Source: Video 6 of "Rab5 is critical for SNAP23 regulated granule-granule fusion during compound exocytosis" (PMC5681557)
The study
The authors use RBL-2H3 cells, a rat mast cell line, to ask how secretory granules fuse with each other and with the plasma membrane when the IgE receptor is triggered, and test the roles of the small GTPase Rab5 and the SNARE protein SNAP23.

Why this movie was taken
It films a cell transfected with shRNAs against Rab5A/B/C; a control-vector movie was made on the same type of microscope. Cells carry NPY-mRFP (red, granule cargo reporter) and were loaded for 48 h with FITC-dextran (green), which is quenched in acidic granules and brightens when their pH rises, for example when a granule opens to the outside. Cells were sensitized with IgE; antigen (DNP-HSA) is added at t = 0. The text says ammonium chloride, which alkalinizes granules, is also added as a check on dye loading; its time is not given. Zeiss LSM Pascal confocal, images every 30 s. Panels appear to be merge (left), red (middle), green (right), judged from colour. No scale given.

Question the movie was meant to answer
With Rab5 reduced, do the red and green signals change after antigen and after ammonium chloride, and if so how, where and when?

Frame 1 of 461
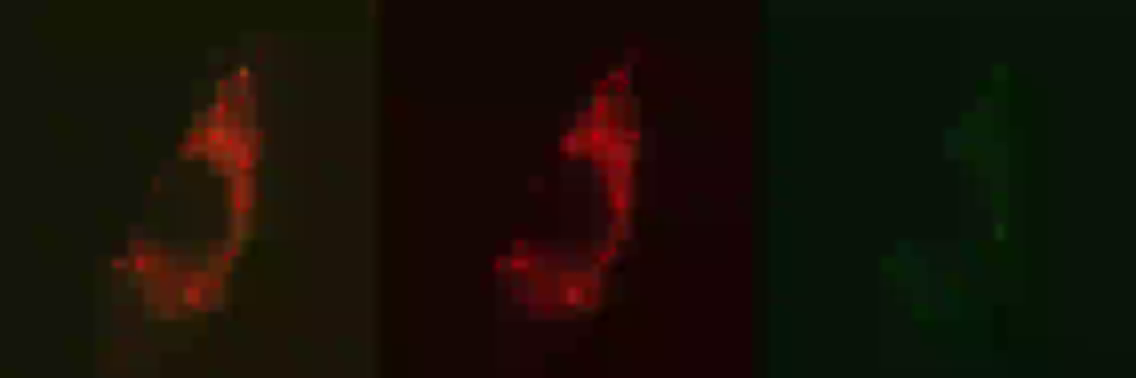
This mast cell stores its cargo in acidic secretory granules, and NPY-mRFP marks them as a crescent packed around a dark oval, most likely the nucleus. The granules gather in two masses at opposite ends of the cell, joined by a thin strip of cytoplasm along one side; a few bright puncta stand out, but most granules are too small and crowded to resolve here. Endocytosed FITC-dextran, which should share these compartments, gives a faint haze over the same regions and one slightly brighter point on the outer edge of the strip. The haze is as expected if the lumens are acidic and quench the dye, although poor loading would look similar; ammonium chloride should separate the two.

In mast cells generally, antigen crosslinks IgE bound to FcεRI, and the resulting kinase signalling and calcium rise drive SNAREs, including SNAP23, to fuse granules with the plasma membrane and, in compound exocytosis, with one another. An opening pore lets protons escape, so FITC would brighten, while NPY-mRFP, far less pH-sensitive, would dim as cargo leaves. The experiment asks whether this still happens with Rab5A/B/C targeted; Rab5 governs early endosome fusion and may also support granule fusion. For now the cell looks at rest: its cargo is retained, and one faint FITC point alone is not evidence of an open granule.

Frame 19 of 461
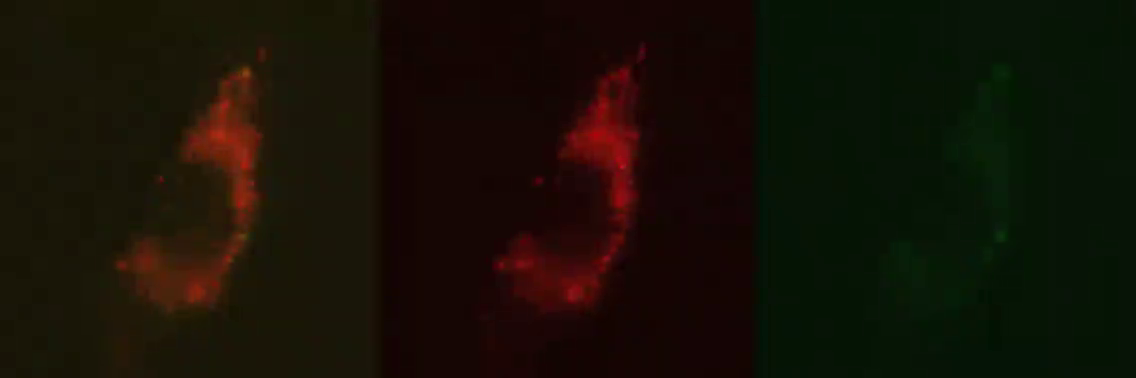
The granules show no sign of release over this stretch: the cell keeps its NPY-mRFP cargo in the same two masses and connecting strip, with no clear loss of signal and no spreading FITC brightening. The outline and main puncta stay in place. The finer grain, including a sharper lone granule across the nucleus from the strip, emerges without movement, so it is better read as video compression resolving, possibly of a single held image, than as granules forming or separating.

The small FITC-dextran point on the outer edge of the strip stays where it was, and another lies near the tapered tip. These are probably less acidic endosomes or granules, or heavily loaded ones; since they do not clearly brighten, they are not evidence of fusion. This quiet period cannot be credited to Rab5 loss, because the frames do not show whether antigen has acted yet.

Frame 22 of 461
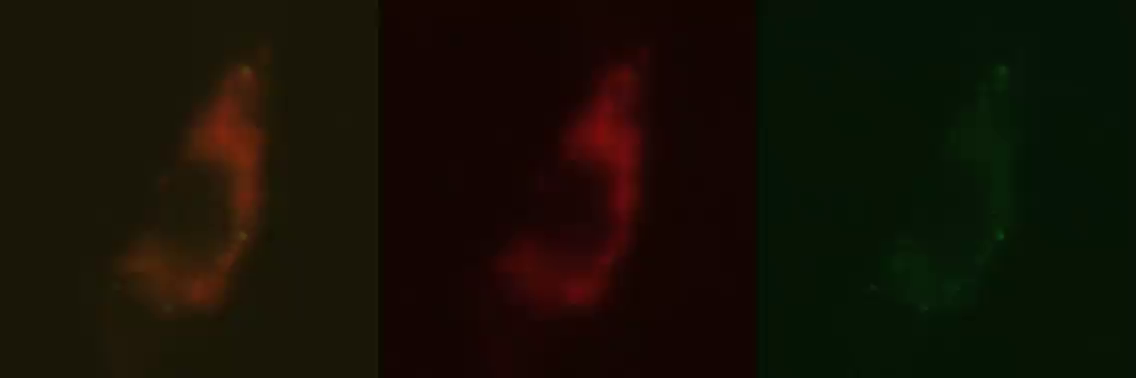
The cell still holds most of its granule cargo: NPY-mRFP keeps the same crescent around the presumed nucleus, with no piece of it missing. It looks dimmer and smoother, and the lone granule across the nucleus has almost vanished, but the loss of detail is simultaneous across the whole cell. Release would more likely empty granules one by one or in clusters, so a new image not yet resolved by the video compression, or a small focus shift, explains this better than exocytosis.

FITC-dextran behaves differently. The points near the tapered tip and on the strip are crisper, and faint new ones appear at the outer border of the lower mass. These could be a few compartments losing acidity, perhaps by opening at the surface, or dextran-loaded endosomes moving into focus. They are too weak and isolated to call fusion; a real opening should persist or brighten. The broad haze barely changes, so there is no cell-wide alkalinization such as ammonium chloride should cause.

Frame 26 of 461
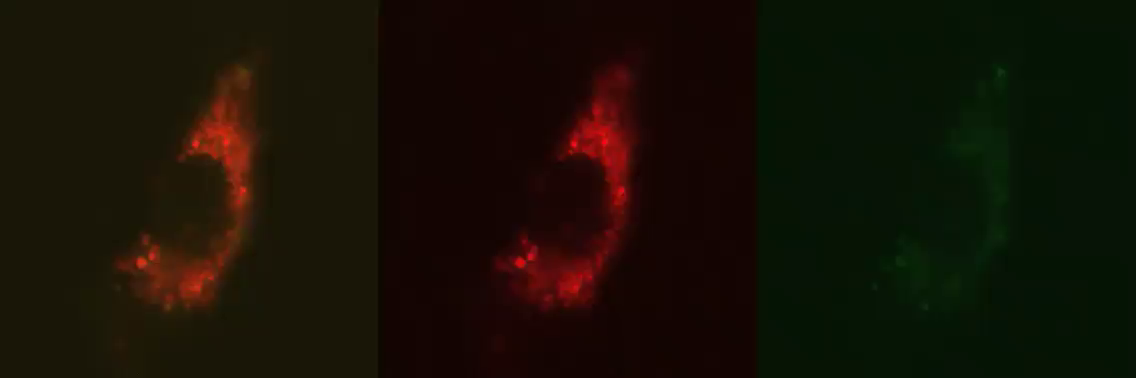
The cell has not lost its cargo: NPY-mRFP returns across the whole crescent, brighter and in sharp puncta, over only a few frames. Secretion cannot refill granules this fast, and a pH change would hardly alter mRFP, so a return to a focal plane through the granules best explains it. This supports focus, more than compression, as the cause of the earlier dimming.

Individual granules now line the nuclear border, and a few large, bright ones cluster at the nuclear side of the lower mass. They could be bigger granules or several crowded together; nothing here shows them fusing.

FITC-dextran stays low. The point on the strip fades while those near the tip and at the lower border persist without clear brightening, so the strip point was probably a compartment that left focus or moved. A faint new spot lies near the large granules, perhaps dextran sharing them, but it is too weak to indicate opening. No antigen response or cell-wide alkalinization is evident yet.

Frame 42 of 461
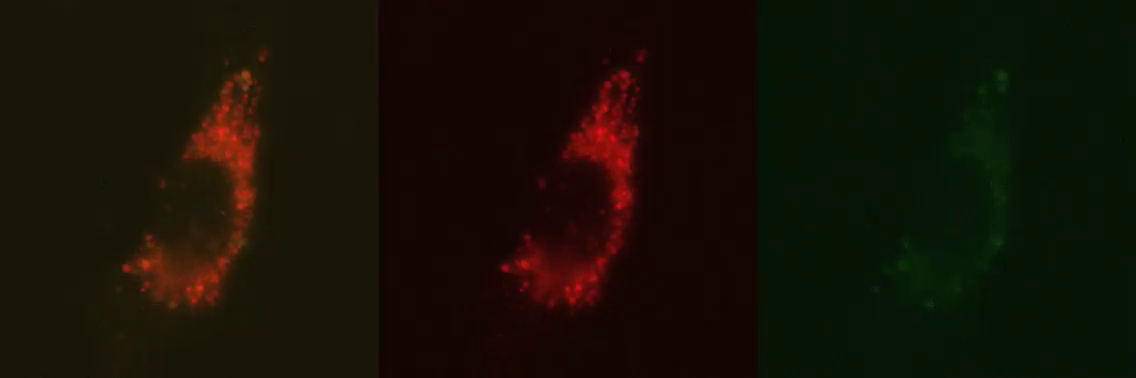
The cell still keeps its granules, and what changes is mainly which of them lie in the imaged plane. NPY-mRFP holds nearly steady at first, then sharpens abruptly late in the interval: the tapered tip resolves into many separate small granules, while faint ones appear over the nuclear area, as if the plane now grazes cytoplasm above or below the nucleus. The lone granule across the nucleus reappears close to its old position, so its earlier disappearance was probably not release.

The brightest granule at the nuclear side of the lower mass dims while a neighbour nearer the cell edge sharpens. Cargo loss could dim one granule, but no FITC-dextran flash accompanies it, so a focus change or short-range movement is likelier.

FITC-dextran persists weakly near the tip, where some puncta coincide with NPY-mRFP, suggesting that a few granules contain both. It does not rise cell-wide, so neither an antigen response nor ammonium chloride alkalinization is visible yet.

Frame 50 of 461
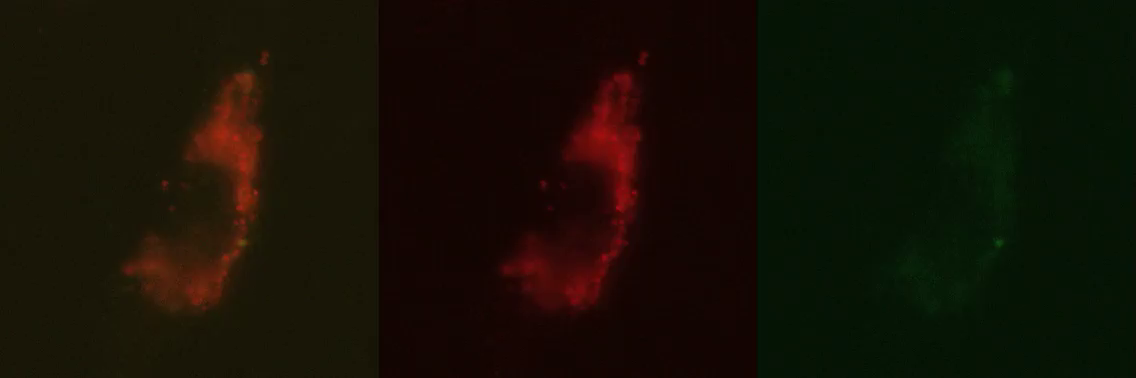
The cell still shows no clear secretory response: it keeps the same NPY-mRFP crescent, while a different set of granules comes into sharp view. Granules in the two masses blur into a smooth haze late in the interval, yet those along the outer strip stay distinct, and the lone granule across the nucleus sharpens together with two fainter neighbours. Widespread release would leave gaps rather than haze, so the imaged plane has probably shifted to a level that holds the strip and the sparse granules near the nucleus, but misses most of the two masses.

One compartment at the lower end of the strip now stands out in FITC-dextran. It was already visible, so its return at the same place suggests that it had earlier left focus rather than moved away. In the merge it overlaps NPY-mRFP, so it may be a cargo granule. A rise in pH, even an opening pore, could brighten it, but its sharpening with neighbouring granules makes focus at least as likely. FITC fades near the tip, so there is no cell-wide alkalinization.

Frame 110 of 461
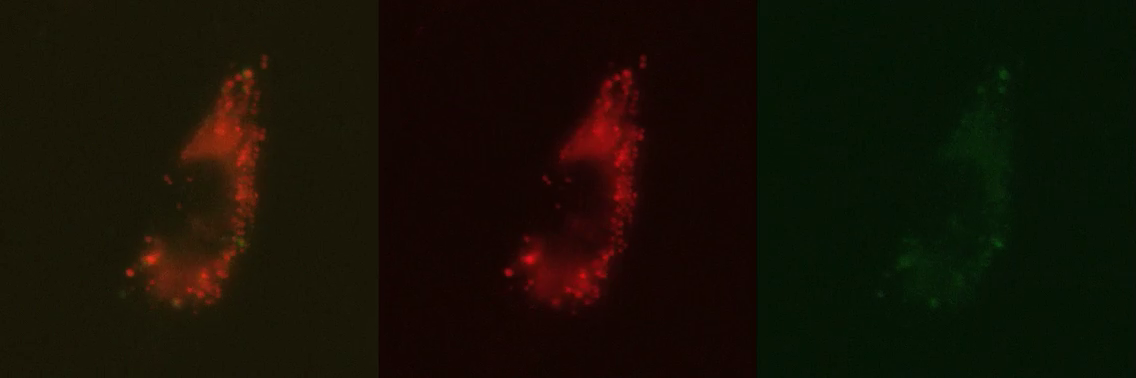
The cell still retains its cargo, and its granules now resolve as many separate bodies lining the outer strip, the tapered tip and the border of the lower mass. NPY-mRFP sharpens early, nearly everywhere together and in place, then holds almost steady. Recruitment to the membrane would need granules to travel, so a plane returning to the cell's edge fits better. The smooth signal left beside the nucleus is probably out-of-focus granules, perhaps with some cargo in the Golgi.

The "lone" granule across the nucleus now appears as two close puncta, which corrects my earlier reading; they were probably just unresolved. The large bright body in the lower mass could be a cluster or a fused granule, but no merging is visible.

FITC-dextran puncta sharpen near the tip and lower border, while the strip point persists and then weakens without a flash, which argues against a lasting pH rise there. Neither clear exocytosis nor cell-wide alkalinization is visible.

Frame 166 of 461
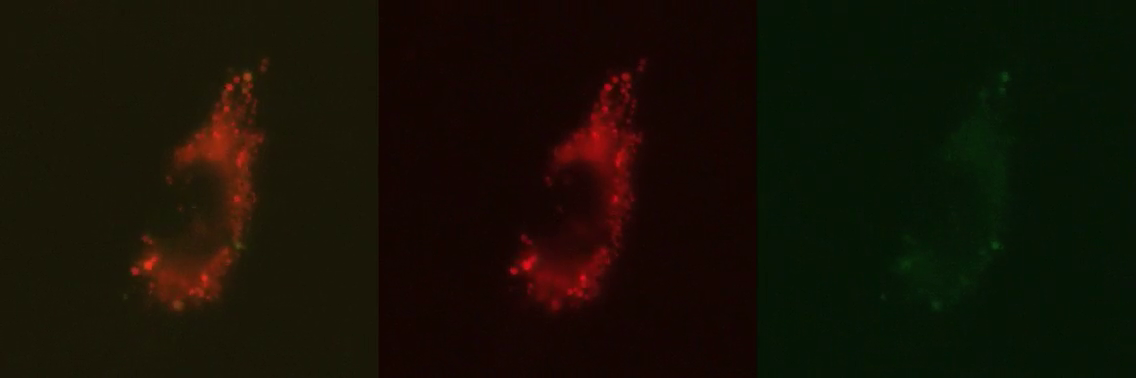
The cell keeps its granule store through this interval, still without clear exocytosis. NPY-mRFP holds steady, blurs briefly across the whole crescent, then recovers to its starting level with granules in nearly the same places. A reversible, cell-wide loss of detail fits a focus shift rather than release.

One pair of granules does change its spacing. The granule at the outer corner of the lower mass and the large bright body close about 40% of the distance between them by about frame 158, while the pair across the nucleus stays nearly in place. This is more than blur and could reflect granule transport or slight retraction of that corner, with some contribution from a changed plane. The two bodies remain distinguishable, so this is approach without visible fusion. The upper mass shows a more granular nuclear border and some puncta over the nucleus fade, probably because the plane has changed.

FITC-dextran holds its level at the tip and strip points, while the general haze weakens by only about a tenth. The strip point therefore probably marks a stable compartment rather than a brief opening. There is still no cell-wide alkalinization.

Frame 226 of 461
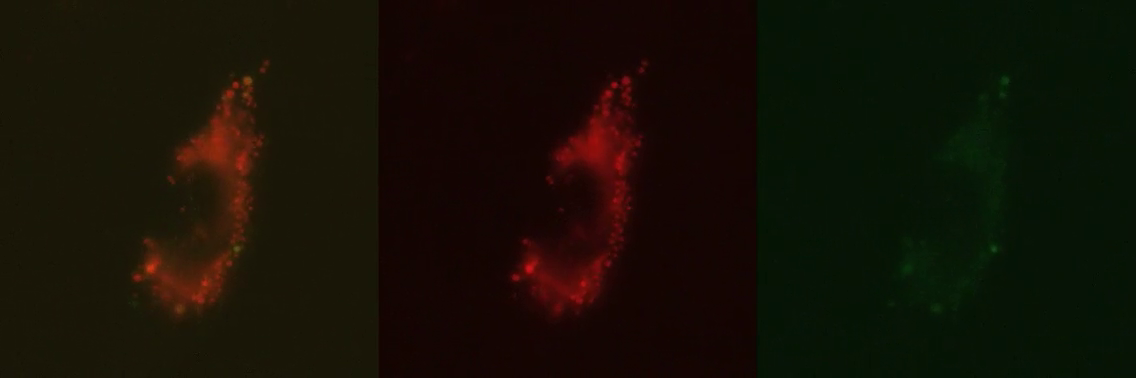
The cell still keeps its granules in place, although NPY-mRFP now dims by about a tenth across the whole crescent. The two masses, the strip and the bright bodies all weaken without gaps opening. Release would more likely remove individual granules in steps, so photobleaching, perhaps with slight focus drift, probably explains most of it; gradual cargo leakage cannot be excluded.

The corner granule and the large bright body come no closer. Both shift slightly in the same direction as the tip and the lower border, so the whole cell or stage is drifting and this is not further granule transport. Their earlier approach has stopped short of visible fusion. The two small granules just above them fade until only one is distinct, with no matching FITC-dextran flash, so loss of focus is likelier than opening.

FITC-dextran is slightly brighter at the strip point by the end, unchanged at the tip, and its haze does not rise. This familiar point has fluctuated before, so it is weak evidence of a local pH rise and shows no cell-wide alkalinization.

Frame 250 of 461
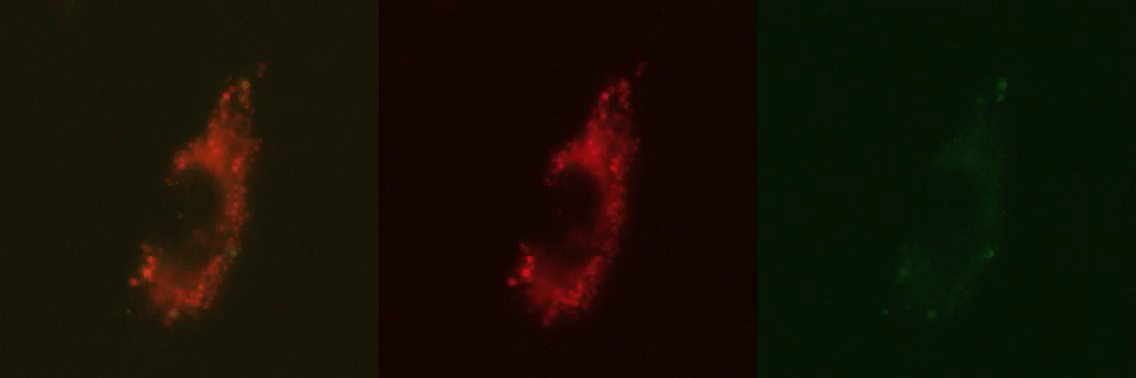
The cell still retains its granule store, and the slow dimming has paused: NPY-mRFP stays level to within a few percent with every granule in place, loses a little detail midway, then sharpens and rises slightly across both masses in the last image. Cargo cannot be replaced that fast, so focus contributes to these small swings; it does not recover the level seen before the earlier dimming, so bleaching probably remains part of that loss.

As the detail returns, the whole cell shifts slightly, both markers together. Strip granules blur while the nuclear border of the upper mass resolves into puncta, so the imaged plane has changed too. Stage or focus movement explains this better than migration; a solution being added could cause it, but that is a guess.

The large bright body in the lower mass now shows distinct puncta just above it. This favours a cluster of granules over one big fused compartment, although newly focused neighbours would look similar.

FITC-dextran points move with the cell without flashing, and the strip point weakens slightly. Neither pore opening nor cell-wide alkalinization is evident.

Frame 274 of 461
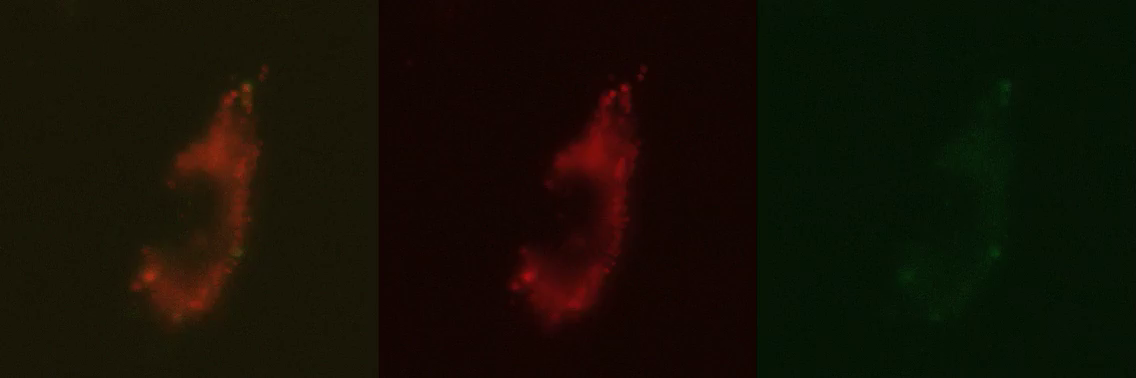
The cell still shows no clear secretion. NPY-mRFP loses its punctate detail in two steps, a small one just after the last note and a larger one in the final image, but a smooth haze remains where the granules were and no gaps open. The outermost granules at the tapered tip stay distinct while the masses and strip blur, so the plane has probably moved relative to a cell that is not flat. Some overall dimming may be bleaching, and slow cargo loss cannot be excluded.

The puncta just above the large bright body fade within the first few frames, while that body persists. With no FITC-dextran flash there, defocus is likelier than release or merging, and whether the body is a cluster or a fused granule stays open.

FITC-dextran softens at the tip, strip and lower border in the same final image. One FITC patch coincides with the large bright body, so that body probably holds both cargo and dextran; the patch weakens slightly rather than brightening, which gives no sign of a pH rise there. Antigen-driven opening and cell-wide alkalinization both remain undetected.

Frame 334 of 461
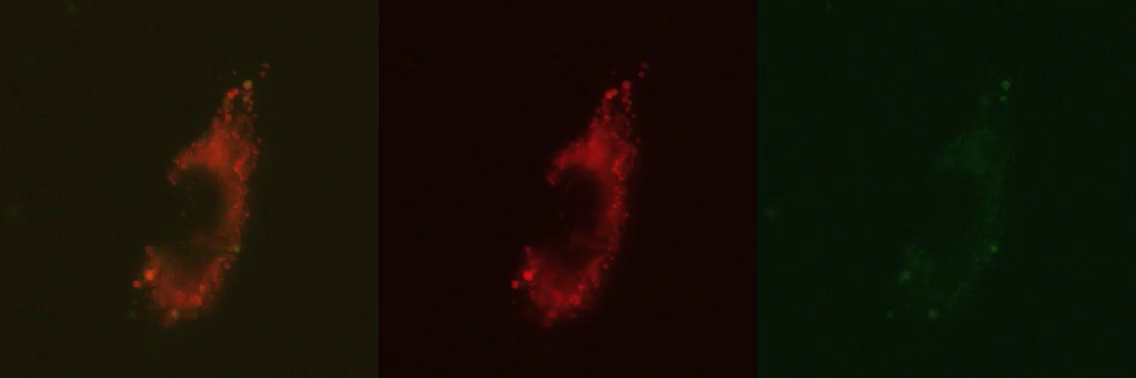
The cell still has its granule store, and the cargo loss I could not exclude earlier now looks unlikely to be large. NPY-mRFP blurs further at first, then returns across the whole crescent as sharp granules in their old places, holds steady, and softens slightly in the masses at the end. Emptied granules could not refill this way, so a drifting focal plane explains the cycle.

The puncta above the large bright body reappear, so their fading was defocus rather than release or merging. That body sharpens into a compact, rounded spot beside the still separate corner granule. This weakens my cluster reading: it may be one large granule, though tightly packed ones remain possible, and its formation was not seen.

FITC-dextran becomes crisper at the tip and at two points on the lower border, while the strip point persists. The tip points overlap NPY-mRFP that is retained, so better focus is likelier than pore opening. No cell-wide alkalinization appears; whether Rab5 loss causes this quiet remains untested here.

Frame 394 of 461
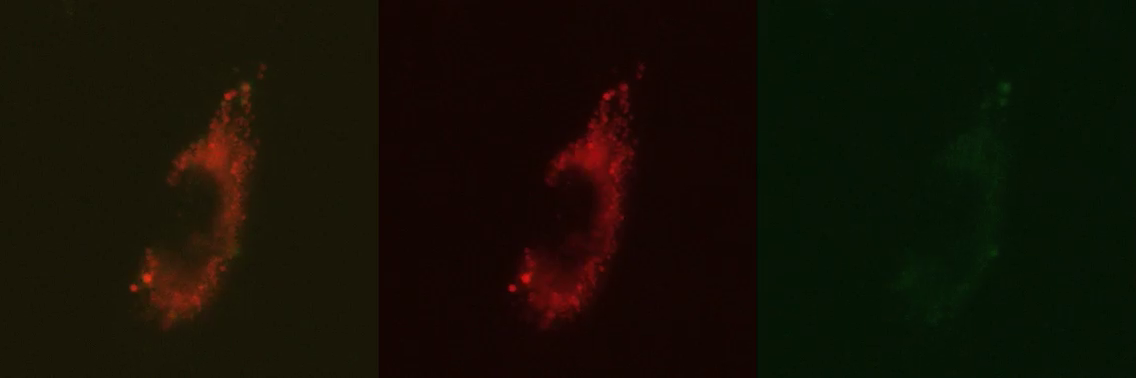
The cell keeps its granule store through another, milder cycle of focus. NPY-mRFP sharpens briefly, softens in the two masses over most of the interval while tip and edge granules stay visible, blurs once more, then resolves again into puncta over the last three images. The signal level drifts down by only a few percent, as bleaching would give. The corner granule and the large bright body stay side by side as two distinct, compact spots, so their long closeness still has not led to visible fusion.

FITC-dextran behaves normally through that recovery: its points at the tip, strip, lower border and large bright body stay distinct while NPY-mRFP sharpens. In the final image alone, the lower-border points and the signal on the large body almost vanish and the strip point loses about a third, while NPY-mRFP and the tip point barely change. A pore opening or pH rise should brighten dextran, at least at first, and no flash precedes this loss. Several separate compartments dimming together in one image fits a momentary focus change affecting the FITC view more than dextran loss, bleaching or reacidification. Cell-wide alkalinization is still absent, so dye loading remains unverified and the dark FITC signal cannot yet prove that granules are acidic.

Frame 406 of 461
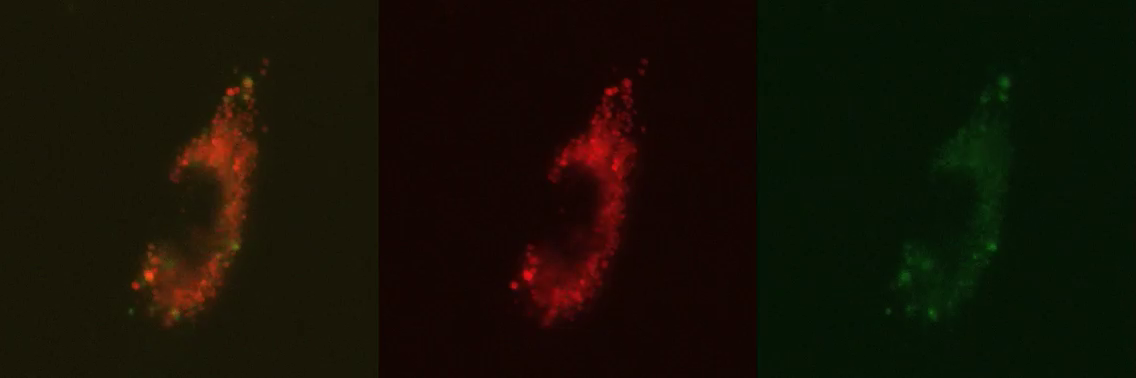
The granules now appear to be losing their acidity across the cell while keeping their cargo. This is the first broad FITC-dextran rise in the movie: its mean signal in the cell more than doubles, nearly all of it in the last image. The tip, strip and lower-border points brighten together, new puncta emerge around the large bright body, and the haze through both masses strengthens, at the same moment in every region. The lower-border points had already come back into view just before this.

NPY-mRFP blurs for one image, resharpens to its former level, and then brightens by about a fifth as FITC jumps, with its granules in place. Cargo release would lower it. Better focus may contribute, yet earlier sharp views brought no comparable FITC rise. mRFP1 is only weakly pH-sensitive (pKa about 4.5, PMC6032295), so its gain is not fully explained; slight relief of acid quenching or less crowding in swelling granules are guesses.

Granule opening should be patchy and eventually release cargo. A near-simultaneous rise with cargo retained better fits ammonium chloride, a weak base that neutralizes closed acidic compartments, although its addition is not marked. If so, the granules were loaded with dextran and had been quenching it, which supports the earlier quiet as a lack of fusion.

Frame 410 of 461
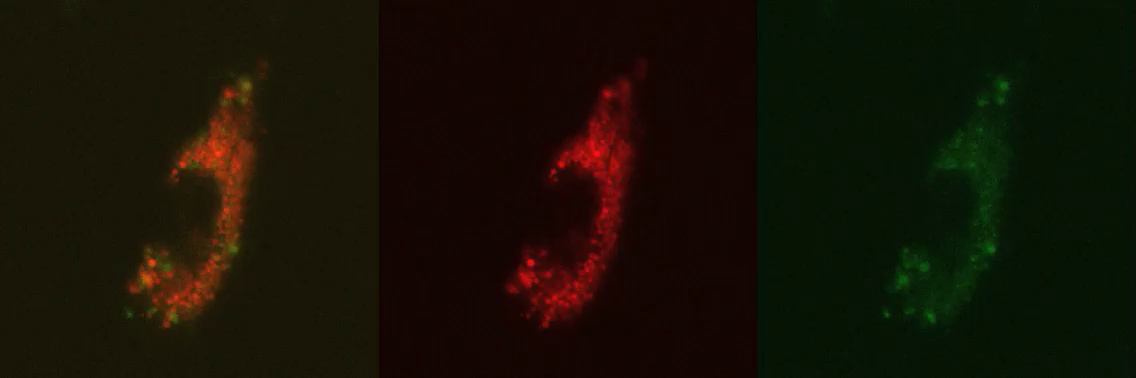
The granules continue to lose acidity while holding their cargo. FITC-dextran rises by a further third or more in one image, in many places at once: more puncta appear at the tapered tip and around the large bright body, and the signal through the upper mass and strip becomes grainier. The plane has shifted again, since NPY-mRFP sharpens along the nuclear border and strip while the tip blurs. But FITC rises even at that blurred tip, so better focus cannot explain all of it.

NPY-mRFP climbs again, to over a third above its level before the rise. FITC spilling into the NPY-mRFP signal is an unlikely cause, because the outermost lower-border point brightens strongly in FITC with almost no NPY-mRFP. A broad rise without gaps in the crescent still fits ammonium chloride neutralizing closed granules better than exocytosis, though its addition remains unmarked.

FITC is strongest in a minority of puncta, several lying beside rather than on bright cargo granules, though the large bright body carries both. Dextran loading is probably uneven, with some in endosomes.

The large bright body becomes a broader, irregular patch and the corner granule dims. Neither shows clear release or merging, and the lobed shape revives the cluster reading over one large granule, although defocus or swelling could contribute.

